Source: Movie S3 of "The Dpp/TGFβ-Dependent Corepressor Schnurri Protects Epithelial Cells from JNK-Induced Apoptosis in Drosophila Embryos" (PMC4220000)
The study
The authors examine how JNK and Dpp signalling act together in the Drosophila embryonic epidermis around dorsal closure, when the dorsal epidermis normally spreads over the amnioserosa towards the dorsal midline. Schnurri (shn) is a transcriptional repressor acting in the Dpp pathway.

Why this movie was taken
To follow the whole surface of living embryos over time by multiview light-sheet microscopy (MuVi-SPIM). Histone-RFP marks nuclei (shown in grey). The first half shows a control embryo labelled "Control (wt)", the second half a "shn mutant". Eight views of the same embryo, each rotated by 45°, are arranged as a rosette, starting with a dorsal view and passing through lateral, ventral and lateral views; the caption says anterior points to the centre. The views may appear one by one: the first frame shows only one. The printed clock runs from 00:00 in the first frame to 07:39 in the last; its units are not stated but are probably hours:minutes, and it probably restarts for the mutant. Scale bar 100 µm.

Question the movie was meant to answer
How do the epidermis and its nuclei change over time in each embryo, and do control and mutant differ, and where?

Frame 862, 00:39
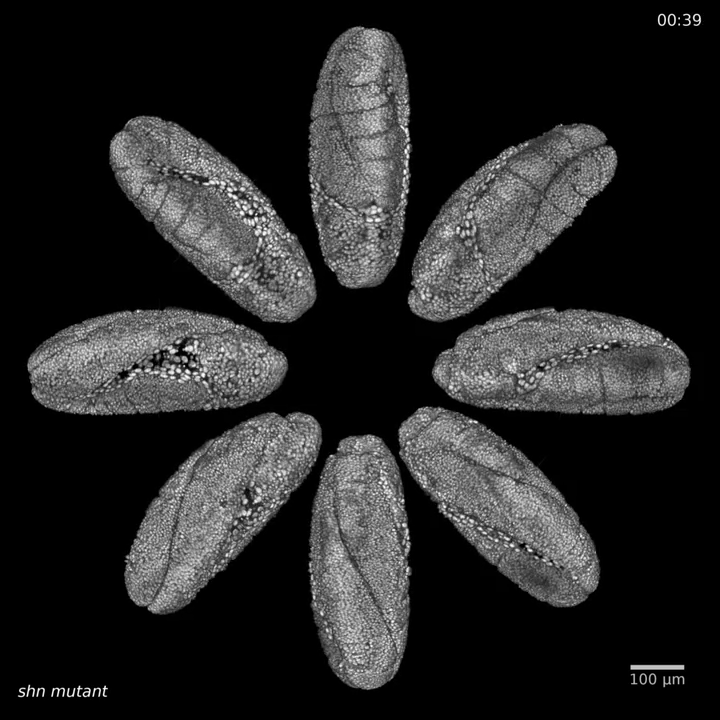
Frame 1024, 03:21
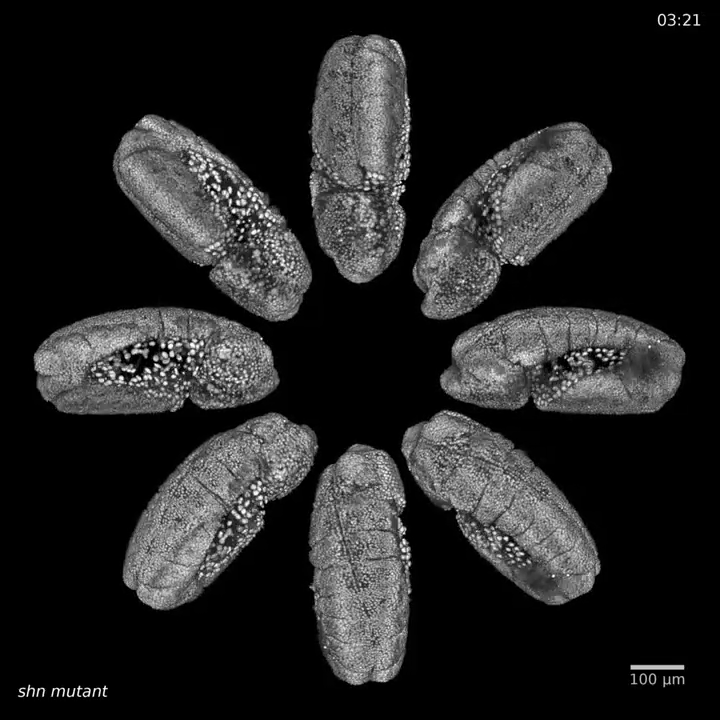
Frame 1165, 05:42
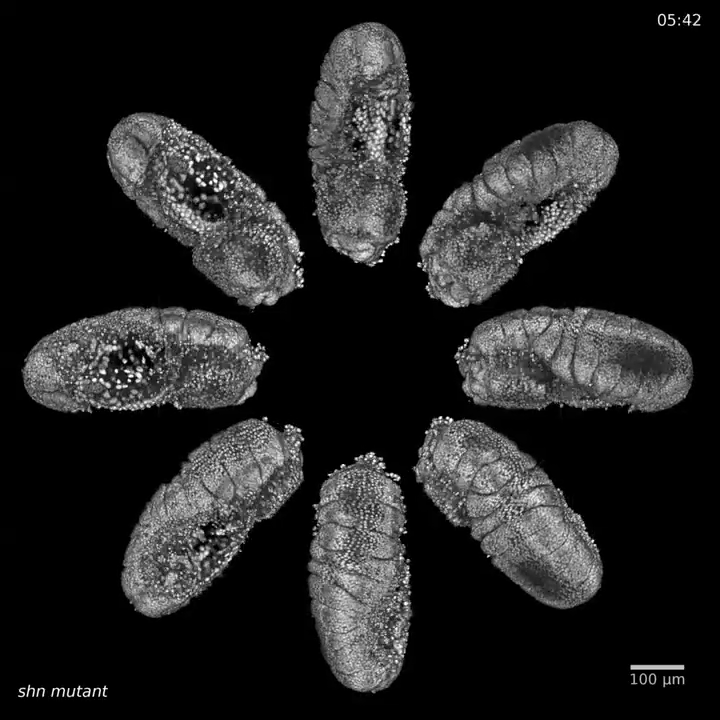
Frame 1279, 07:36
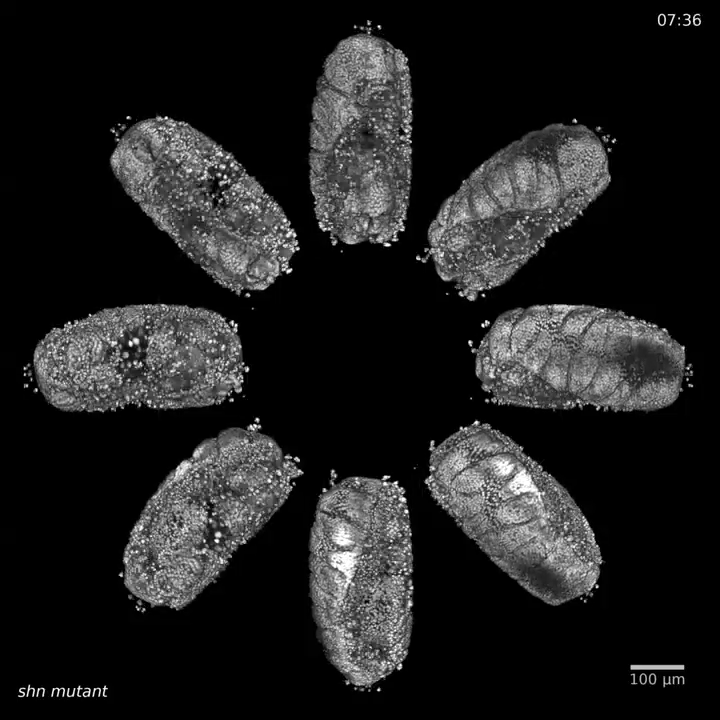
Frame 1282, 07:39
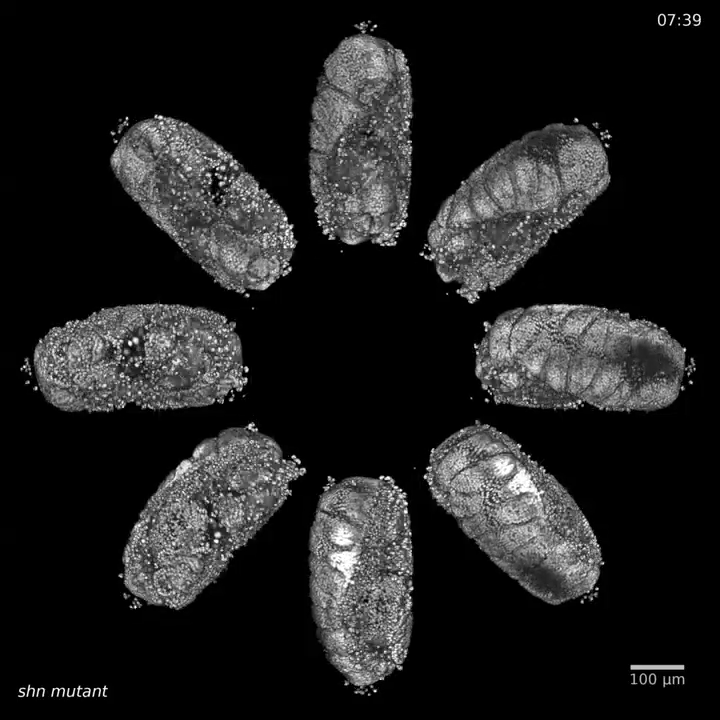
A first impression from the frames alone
Epidermal order fails first in a dorsal border strip on both flanks, before germ-band retraction has finished. Seen: from about 03:50 to 04:45, while the tail is still withdrawing, a pocket behind the head loses nuclei. Dim, nucleus-poor strips with small bright nuclei then line the epidermal border on both sides. The amnioserosa still shows many large nuclei in the dorsal view at 04:36, and the belly stays ordered. Established: JNK and Dpp act at this border. Inference: the epidermal rim, rather than the amnioserosa, may be the primary site of failure. Without Schnurri repression, a JNK-driven death programme may kill leading-edge cells before they can pull. The failure would then be loss of the closing cells, not just weak closure.

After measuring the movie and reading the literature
Dorsal skin edge breaks down before closure
In one fly embryo lacking Schnurri, a pocket without nuclei opens beside the dorsal skin edge, clearly on one flank, while the tail is still pulling back; the source paper already reports the loss of this edge, and its other mutant movie shows the covering membrane leaving before the skin shrinks.

In the retracting fly embryo the tail withdraws and exposes the amnioserosa, bordered by dorsal epidermis. The first reader proposed that in the shn mutant this border fails first, on both flanks, before retraction ends.

What counts against it comes first. The nucleus-poor pocket is measurable on 1 of 2 flanks of the single mutant embryo; the same test on the other flank gives 0-2%, like the control. That flank does gain small bright nuclei, so it is disordered without being empty. Nor is the amnioserosa plainly spared: on the pocket's flank its nuclei clump beside a black gap at the same time.

What stands is a new pocket behind the head on one flank: 0-3% of a fixed region until frame 1006, 11-17% at 1015-1024 and 36% at 1069, with neighbouring epidermis at zero and control at 0-2%. It begins about half an hour earlier than stated. The tail is still moving at frame 1108, so failure before the end of retraction is seen in this embryo.

Movie S2, a second mutant embryo with outlined cells, gives an order. Gaps lie at the amnioserosa margins at 11-22 minutes, and the membrane is essentially gone by 50-55. The epidermal margin then advances dorsally until about 178 minutes and retreats strongly only by 234-290. Fig S3D, made from this movie, shows the same sequence without comment. This is close to the refuting case the first reader named, in 1 of 1 embryo. Against it, the paper's nuclear count already falls by about 117-150 minutes (Fig S4G), so edge cells could be dying before the margin moves.

The core is published. The paper reports loss of dorsal epidermis during stages 12-14, with debris and macrophages at the dorsal edge, in this movie; it shows the pocket and falling counts and dorsal reaper and caspase. Its shn reaper embryos stop gaping yet still fail to close, so 'loss of the closing cells, not just weak closure' is too strong.

My best explanation is combined seam failure: edge death plus amnioserosa withdrawal, with the pocket as an opened seam. Cause is untested here; no caspase, JNK or membrane signal exists in Movie S3. Seam tears are known in septate-junction mutants. Only the order in shn is left as possibly unreported, and one embryo cannot establish it. A membrane and caspase marker in the same embryo would settle it.

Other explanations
(a) First reader's reading, reaper-driven death of leading-edge epidermis as the sole first event, about 25%. For: stage 11 reaper, Cut-cell loss by stage 13, early fall in S4G. Against: Movie S2 order in 1 of 1 embryo; shn reaper embryos stop gaping but still fail to close, so loss of closing cells is not the whole cause. (b) Geometric exposure of deeper tissue by the withdrawing tail, about 10%. For: timing. Against: control 0.00-0.02 at retraction on both flanks. (c) Shadow or fusion artefact, about 5%. For: the pocket is measurable only on the flank that carries a fixed dark patch. Against: it is separate, new, and bordered by sharp nuclei. Small bright nuclei may be macrophages, pyknotic cells or both; histone-RFP cannot tell.

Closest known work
PMC4220000 (opened; source): same embryo, same finding, same proposed mechanism; it does not single out the head pocket or rank epidermis against amnioserosa. PMC9553006 (opened, passages): nearest other paper; septate-junction mutants in which epidermis tears from amnioserosa late in closure, also citing E-cadherin and Armadillo mutants with leading-edge tears; same kind of seam failure, different genes, later stage, no edge death in the passages read. What is left as new is only the order in shn (amnioserosa withdrawal before margin retreat), in one embryo. PMC5495517 (opened; searched words gave no match). PMC5851697 (opened; no relevant passage). PMC3247863 (search abstract only): raw mutants, excess Dpp causes heart-cell apoptosis through JNK; different tissue and opposite Dpp change. From memory, untested: Fernandez 2007 and Wada 2007 on Dpp and the amnioserosa-epidermis connection.

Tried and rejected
Whole-view nucleus-poor area (control belly 7-10%; control 1:30 view up to 5.7%), debris count outside the outline (no separation), fixed large-nucleus threshold (too strict in a check, relaxed), AS count per view (changes with roll and uncovering), first margin measure in Movie S2 (noisy; replaced by upward scan), L-flank pocket test (negative). Posterior dark patch excluded as shading.

